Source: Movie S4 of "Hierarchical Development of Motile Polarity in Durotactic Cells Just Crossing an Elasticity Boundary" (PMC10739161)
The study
The authors culture mouse NIH/3T3 fibroblasts on photocured styrenated gelatin gels, either of one uniform stiffness or patterned with a stiff square on a softer base, and study cell migration, cell shape and focal adhesions.

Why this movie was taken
The text cites Movies M1–M4 for cells on uniform gels of different stiffness, as comparison for cells at a soft–stiff boundary (M5). By its number this should be a uniform gel; which stiffness is not stated (gels of 25, 40, 150 and 250 kPa were used elsewhere in the study), and the file has no caption of its own. The cells stably express paxillin, a focal adhesion scaffold protein, fused to the yellow fluorescent protein Venus. One grayscale fluorescence channel, single panel; brighter means more Venus-paxillin. Printed clock in minutes, 0 to 44 min; 12 frames, so about 4 min apart. No scale bar is visible.

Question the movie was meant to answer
How do the outline, position and paxillin-labelled adhesions of a cell on a gel of uniform stiffness behave over less than an hour?

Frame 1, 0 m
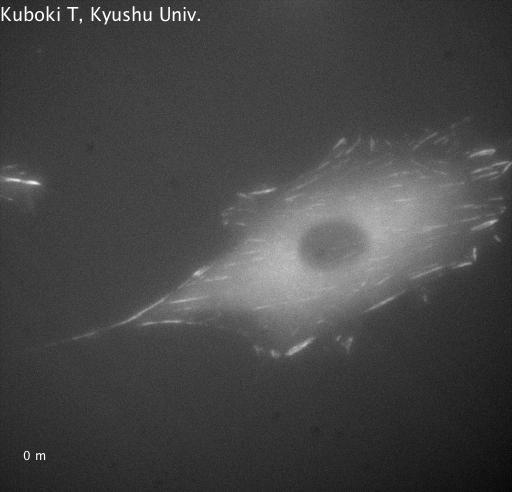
A fibroblast holds its substrate through focal adhesions, where integrins bound to matrix outside are linked to actin inside by proteins such as talin, vinculin and paxillin. In fibroblasts generally, small adhesions form behind an advancing edge; those engaged by myosin-driven actin flow and a stress fibre grow and elongate, while many others disassemble, and the rear must release its adhesions for the body to advance. How much the amount of tension itself matters is debated: in U2OS cells adhesions grew at the same rate with tension cut by 75%, though they lasted less long (PMC3726642). Gel stiffness sets how much resistance that pull meets. With no stiffness boundary expected here, the movie tests what shape and adhesions do without that external cue.

This cell is well spread and polarised. Its broad end carries many separate, elongated Venus-paxillin plaques, most aligned with the cell's long axis, as expected if stress fibres are pulling along it, though actin is not labelled. The opposite end narrows into a long, thin tail with streaks of paxillin along its edges, probably a trailing process still attached. Shorter clusters mark small protrusions along both flanks, and thin streaks lie beneath the body. The diffuse glow is probably unbound cytosolic paxillin, brightest where the cell is thick and largely excluded from the nucleus. A neighbour's bright adhesion lies beyond the tail side. The shape suggests a front and a rear, but one frame cannot show whether the cell is moving.

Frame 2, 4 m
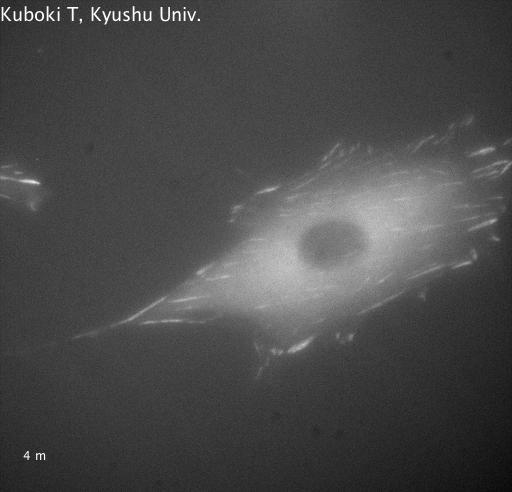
The fibroblast is remodelling its edge while its body stays anchored: the nucleus has hardly moved, and most of the large Venus-paxillin plaques at the broad end and the streaks in the tail persist. Turnover is local. At one corner of the broad end, paxillin has gathered into brighter clusters farther out, probably new adhesions under a small advance of the edge. On the flank nearer the tail, the outermost adhesions have faded or been replaced by ones slightly farther in, so that small protrusion is probably drawing back. On the opposite flank, a thin paxillin-marked projection now reaches outward beyond a plaque that has held.

Stable plaques probably keep the cell under tension while short-lived peripheral ones test the gel on several sides. Actin and force are not visible, so that balance is inferred. The tail has not released, and four minutes is too short to establish net migration.

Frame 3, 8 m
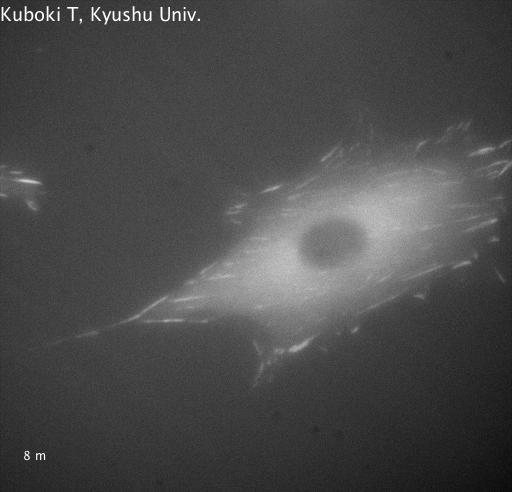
The fibroblast keeps probing the gel at its edges without moving its body: the nucleus is in place and the tail is still attached. Off one corner of the broad end, a thin paxillin streak has appeared beyond the earlier adhesions and at an angle to them, probably a new contact under a narrow protrusion. Midway along one flank, faint thin streaks now reach outward well past the earlier edge adhesions, by roughly half a nuclear length. On the opposite flank, the projection seen at 4 min has lengthened and gained paxillin beside a plaque that persists, while a nearby pair of small clusters has dwindled to one spot closer to the body.

The broad-end plaques look dimmer at their inner parts, but streaks under the body, in the tail and in the neighbour have dimmed by a similar fraction, so this is softer focus rather than paxillin leaving. The small protrusion nearer the tail has not drawn back further, so its retraction was slight or brief. Gains and losses on several sides do not yet add up to a direction.

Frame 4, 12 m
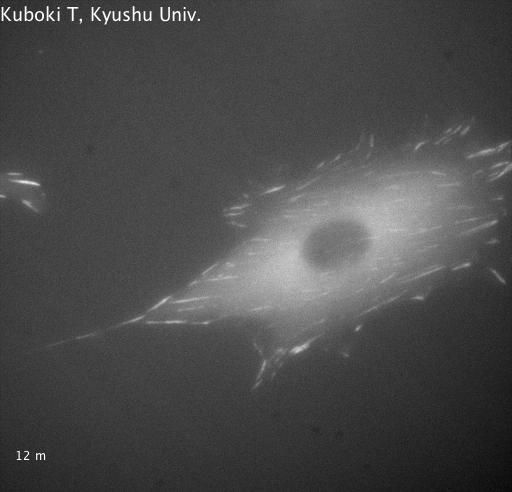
The fibroblast is now consolidating several of the contacts it recently made. The narrow streak off one corner of the broad end has brightened and lengthened inward, while at the opposite corner diffuse paxillin has resolved into short, parallel plaques. Both changes fit nascent contacts recruiting scaffold and elongating as actin pulls on them, though force is not visible. Paxillin has also increased in the flank protrusion nearer the tail and in the projection opposite, with a faint new spot beyond the edge beside it. Everything in the field is in sharper focus than at 8 min, the neighbour included, so the new shapes and lengths are better evidence than brightness.

Growth is selective: one plaque midway along the flank has broken into shorter pieces lying slightly farther in, and the thin streaks beside it have become brighter and shorter, no longer reaching as far out, so contacts there are being exchanged while that probe draws in. In the tail, the long streak along one edge has separated into two.

The nucleus has edged slightly toward the broad end and its long axis has tilted about 10 degrees, into line with the cell's own axis, while large plaques stayed put; the tail remains attached, so this is not yet migration.

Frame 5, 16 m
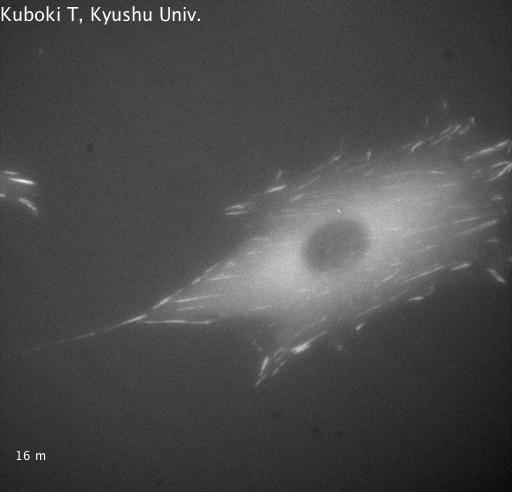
The fibroblast is now pruning several of the contacts it had just built while keeping others. On the flank nearer the tail, the protrusion has lost its innermost small streak and a small spot beside it, leaving two compact parallel plaques whose outer tips have held. Farther along that flank, the thin outward streaks have shrunk to a short spot closer to the body, so that probe did not hold. On the opposite side, the projection's tip has drawn back slightly and the faint spot beyond the edge has moved inward and dimmed. Contacts that never mature are probably disassembling or sliding inward as actin pulls on them.

Probing continues elsewhere: a short streak now points outward from a persistent flank plaque, and faint paxillin spots lie beyond the parallel plaques at the broad end, perhaps marking a new local advance. The nucleus has not continued its earlier shift, but its long axis has tilted about another 10 degrees, now past the cell's axis, so something inside is still pulling or pushing on it although the adhesions at both ends hold. The tail remains attached, and adhesion exchange still outpaces movement of the body.

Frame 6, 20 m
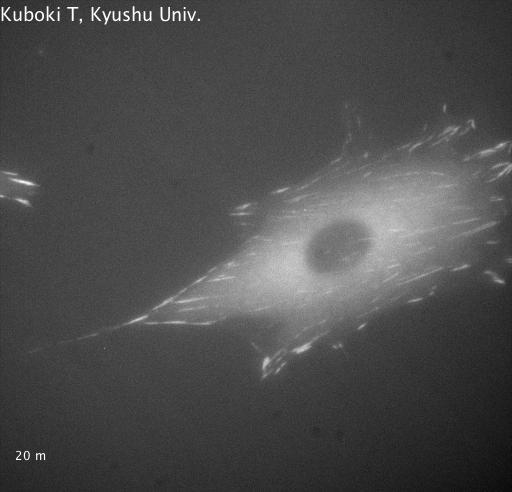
The fibroblast has sent out a new, longer probe from one flank while drawing in protrusions elsewhere. Midway along the flank where the earlier thin streaks had failed, faint paxillin spots and streaks now run well outward, probably nascent contacts beneath a narrow, branched protrusion; whether they can bear load is not yet clear. Near the broad end, a diffuse spot beyond the edge has condensed into a short streak, so that probe gained paxillin.

Other contacts yield. The short outward streak beside the flank plaque has gone, and the two parallel plaques nearer the tail lie closer to the body. On the opposite flank, the projection has shortened while paxillin has thickened near its tip, perhaps as tension packs its adhesions together. These inward shifts exceed the slight drift of the field.

Most broad-end plaques and the tail's streaks persist. The nucleus has edged slightly further toward the broad end, its long axis still tilted past the cell's, but local edge exchange produces no clear translocation.

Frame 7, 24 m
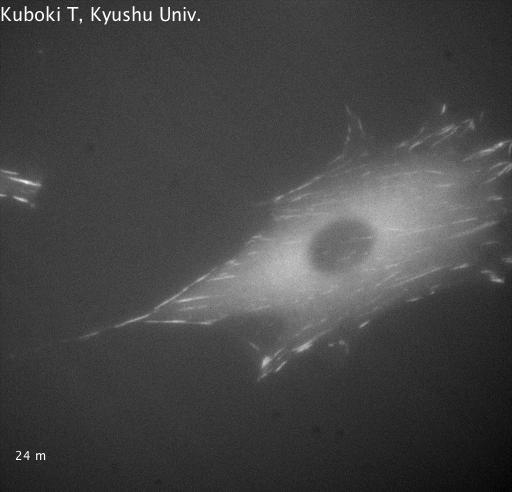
The fibroblast has let go of one flank protrusion while reinforcing another. The two parallel plaques on the flank nearer the tail are gone, and the cell's edge there now lies farther in, next to streaks that have persisted. A neighbouring plaque has shifted and now forms the end of a nearly continuous streak along the edge, with only a faint thread beyond it, possibly a retraction fibre. The plaques had already been moving inward, so actomyosin pull plus adhesion disassembly is a likely cause, though which came first was missed between frames.

Farther along the same flank, the branched probe's faint spots have become clearer, more continuous paxillin streaks without reaching farther out. These contacts are recruiting scaffold for now; that alone does not show that they hold load or will last. The opposite projection has lengthened slightly again.

In the tail, paxillin has strengthened partway out while the thinnest stretch has dimmed; it still seems attached. The nucleus has shifted slightly toward the broad end and keeps its tilt, too little to establish migration.

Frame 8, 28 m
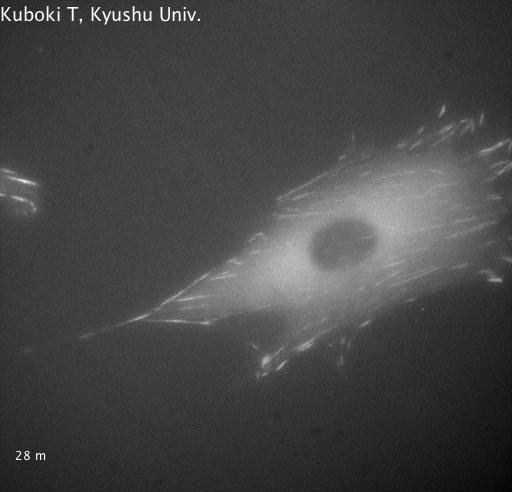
The fibroblast has withdrawn its longest flank probe, while new contacts gain paxillin elsewhere. Most of the branched streaks have vanished within four minutes, leaving one short, faint remnant nearer the body, so the scaffold they had gathered did not make them last. Perhaps the protrusion lost its actin support or its adhesions gave way under pull; actin and force are not visible, so this stays open.

At the adjacent corner of the broad end, the isolated outer streak persists and a faint neighbour has become a distinct short plaque, so contacts there are surviving better. On the opposite flank, paxillin streaks now extend outward from a small cluster, probably a new probe, while plaques farther toward the broad end have faded.

The tail's paxillin has become patchier: the streak partway out has shortened and dimmed and one edge streak has begun to lose its outer part, but a faint spot remains far out and the base is still anchored. The nucleus has swung back by about 17 degrees into line with the cell's axis while its centre moved only slightly toward the broad end, so it is being turned in place rather than carried forward.

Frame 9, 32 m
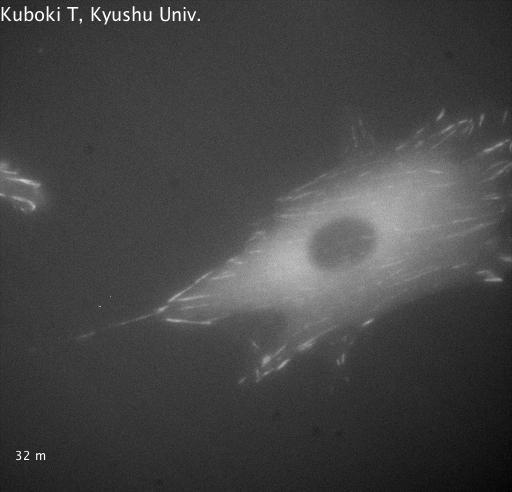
The fibroblast is drawing in the base of its tail while the thread beyond stays in place. The point where its two paxillin-lined edges meet has moved toward the body, and the bright stretch just beyond it has thinned to a dim thread, losing about half its contrast. Slightly softer focus dims the whole field, but by much less. One edge streak has lost its outer part while its inner end stayed put, so paxillin is probably leaving the distal side rather than the whole adhesion sliding. A small streak farther out along the thread has not moved, so the tail is narrowing, perhaps into a retraction fibre, but has not detached.

The cell is also probing again where its longest flank probe collapsed: faint, branched streaks have reappeared there within four minutes, so that failure did not silence the region. New paxillin spots lie beyond the broad end and the opposite flank's cluster, while the probe beside that cluster has become more compact.

The nucleus has not moved on toward the broad end, so rear thinning is not yet translocation.

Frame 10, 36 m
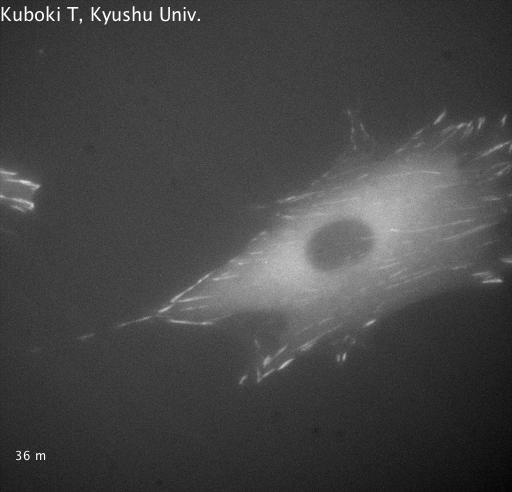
The fibroblast is building up several of its newest contacts, and its tail is holding. The spot beyond the flank cluster nearer the tail has become a short plaque, as has the outermost one at the broad end. Both fit nascent adhesions recruiting paxillin, though sharper focus, which also crisps the neighbour's plaques, inflates the brightening. Selection continues alongside: the adjacent compact probe now ends in two short parallel plaques, and the faint spot beyond it has gone.

The branched probe on the other flank reaches farther out along clearer streaks, so the cell is protruding again where it failed. Its earlier collapse warns against calling this stable. A faint streak also points outward nearer the tail.

The point where the tail's edges meet has not retreated further, and paxillin has partly recovered along the thread and at its far end, so these contacts are being thinned and refilled rather than simply released. The nucleus has slipped slightly tailward, opposite to its earlier shifts, so there is still no net advance.

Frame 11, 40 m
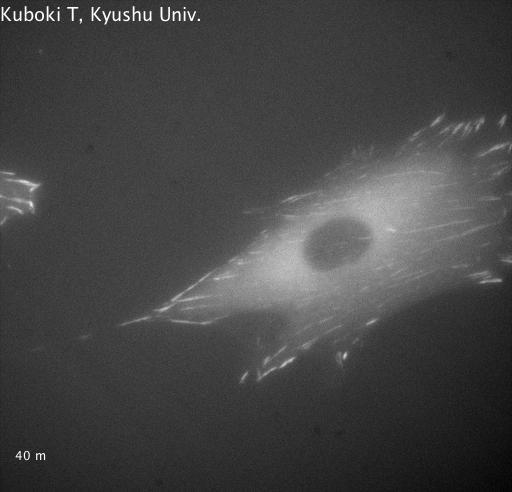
The fibroblast has again abandoned its mid-flank probe: the branched streaks that reached farther out at 36 min are gone, leaving only short, faint spikes near the edge. Counting the fainter streaks of 8 min, this is the third time the region has reached out and drawn back, at intervals of about 12 to 16 min. It keeps protruding, but its contacts do not last. Weak adhesions or loss of actin support could each explain that, and neither can be measured here.

Newer plaques elsewhere are surviving better. The outermost ones at the broad end and on the opposite flank persist, and a row at the broad corner is now distinct and parallel. The compact flank probe's two plaques have converged, with a faint thread beyond, perhaps drawn together by tension.

In the tail, the streak partway out has dimmed without sliding inward, while the inner streak and base hold, so scaffold is probably leaving that remote contact in place. The nucleus has edged tailward again, arguing against steady advance toward the broad end.

The neighbour is remodelling too: its plaques have spread, with paxillin now along the edge between them.

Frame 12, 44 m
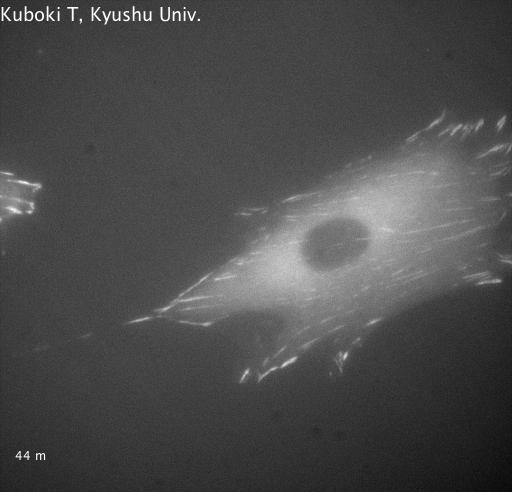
The fibroblast ends the movie still exchanging edge contacts around an anchored body. On the flank where the long probe repeatedly collapsed, the remaining spikes have gone, leaving a few small spots at the edge. Nearer the tail on that side, the faint streak first seen at 36 min has become a pair of short plaques, so this probe has lasted long enough to recruit more paxillin. On the opposite flank, the outermost plaque has thickened, and the compact probe holds with fine threads and a faint spot beyond it.

At the broad corner, the parallel plaques persist but sit slightly farther in, while one outer plaque has slid inward, still strong, and trails a thin, curved thread where its outer end had been, suggesting slight withdrawal. Both edge streaks at the tail's base have shortened at their outer tips, yet paxillin has thickened in the thread just beyond and the distal spots remain, so the tail has not visibly released.

The nucleus has moved slightly tailward again and lies within about a twentieth of its own length of where it began. Over 44 minutes the tail's base drew in by roughly half a nuclear length and the broad corners set contacts farther out, but the cell kept its overall shape and its nucleus did not follow, so there is no clear net migration; one cell on a gel of unstated stiffness cannot show why.

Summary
A fibroblast moves when new front adhesions bear load and the rear lets go. Here Venus-paxillin shows adhesions assembling and disassembling while the body stays anchored. From 0 to 12 min, contacts at the broad end and on both flanks gained paxillin. By 24 min the flank protrusion nearer the tail had lost its plaques, while the opposite projection persisted. Midway along the first flank, a probe reached out three times, faintly at 8 min and then as branched streaks at 20–24 and 32–36 min, and was withdrawn by 16, 28 and 40 min. Other contacts lasted: plaques at the broad corner and on the opposite flank were still present at 44 min. The tail's base retreated mainly between 24 and 32 min; its edge streaks then shortened a little more, but the junction held and patchy paxillin remained beyond it. The nucleus shifted by about a sixth of its length toward the broad end by 28 min, then mostly back, and its long axis tilted by about 25 degrees between 8 and 20 min before swinging back into line with the cell by 28 min. Persistent adhesions at both ends probably balance actomyosin pull, but neither actin nor force is visible.

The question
This movie answers the question partly. The cell kept its elongated outline, with a broad end and a tapered tail, and its nucleus ended close to where it began (0, 28 and 44 min), so there was no clear net migration, although the tail's base drew in by about half a nuclear length. Its margin changed repeatedly as flank protrusions came and went. Peripheral adhesions turned over within one or a few 4-min intervals, while aligned streaks under the body and many at the broad end lasted longer. The broad end touches the field's edge, so its extent is not fully seen. By contrast, in the study's soft–stiff boundary movie (M5) one cell carried its nucleus more than two nuclear lengths in the same 44 min. With one cell in each and this gel's stiffness unstated, that difference cannot be assigned to stiffness or to the boundary.

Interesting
The mid-flank probe grew and collapsed three times in the same region, about every 12–16 min. That could mean a local site of Rac or Cdc42 activity persists while its adhesions fail. The recurrence is clear, though 4-min frames and three rounds cannot establish a rhythm; the cause is a guess. Imaging a Rac or Cdc42 biosensor with actin, every few seconds, would test it.

On the flank nearer the tail, plaques lost by 24 min were followed by a new pair close to the same place by 44 min. Retraction fibres or deposited matrix might guide re-adhesion, or this may be chance. I am moderately sure of the location, unsure of the reason. Labelled fibronectin and a membrane marker, with many cells scored against random placement, would help.

The nucleus tilted and swung back while the body stayed anchored. Nuclei of glioma cells held in an elongated shape also move back and forth, driven by dynein in one line and, together with the whole cell, by actomyosin in another (PMC3972233); which acts here is unknown. I am sure of the change in the long axis, less sure whether the nucleus turned or was reshaped. A chromatin marker with dynein or myosin inhibition would tell.

Tail paxillin became patchy, with distal spots remaining as the base retreated. The cell may disassemble rear adhesions piecemeal, or leave membrane and integrin behind. I am fairly sure of the pattern, though focus affects faint spots. Imaging integrin and membrane with traction force microscopy, with and without myosin inhibition, could distinguish these.

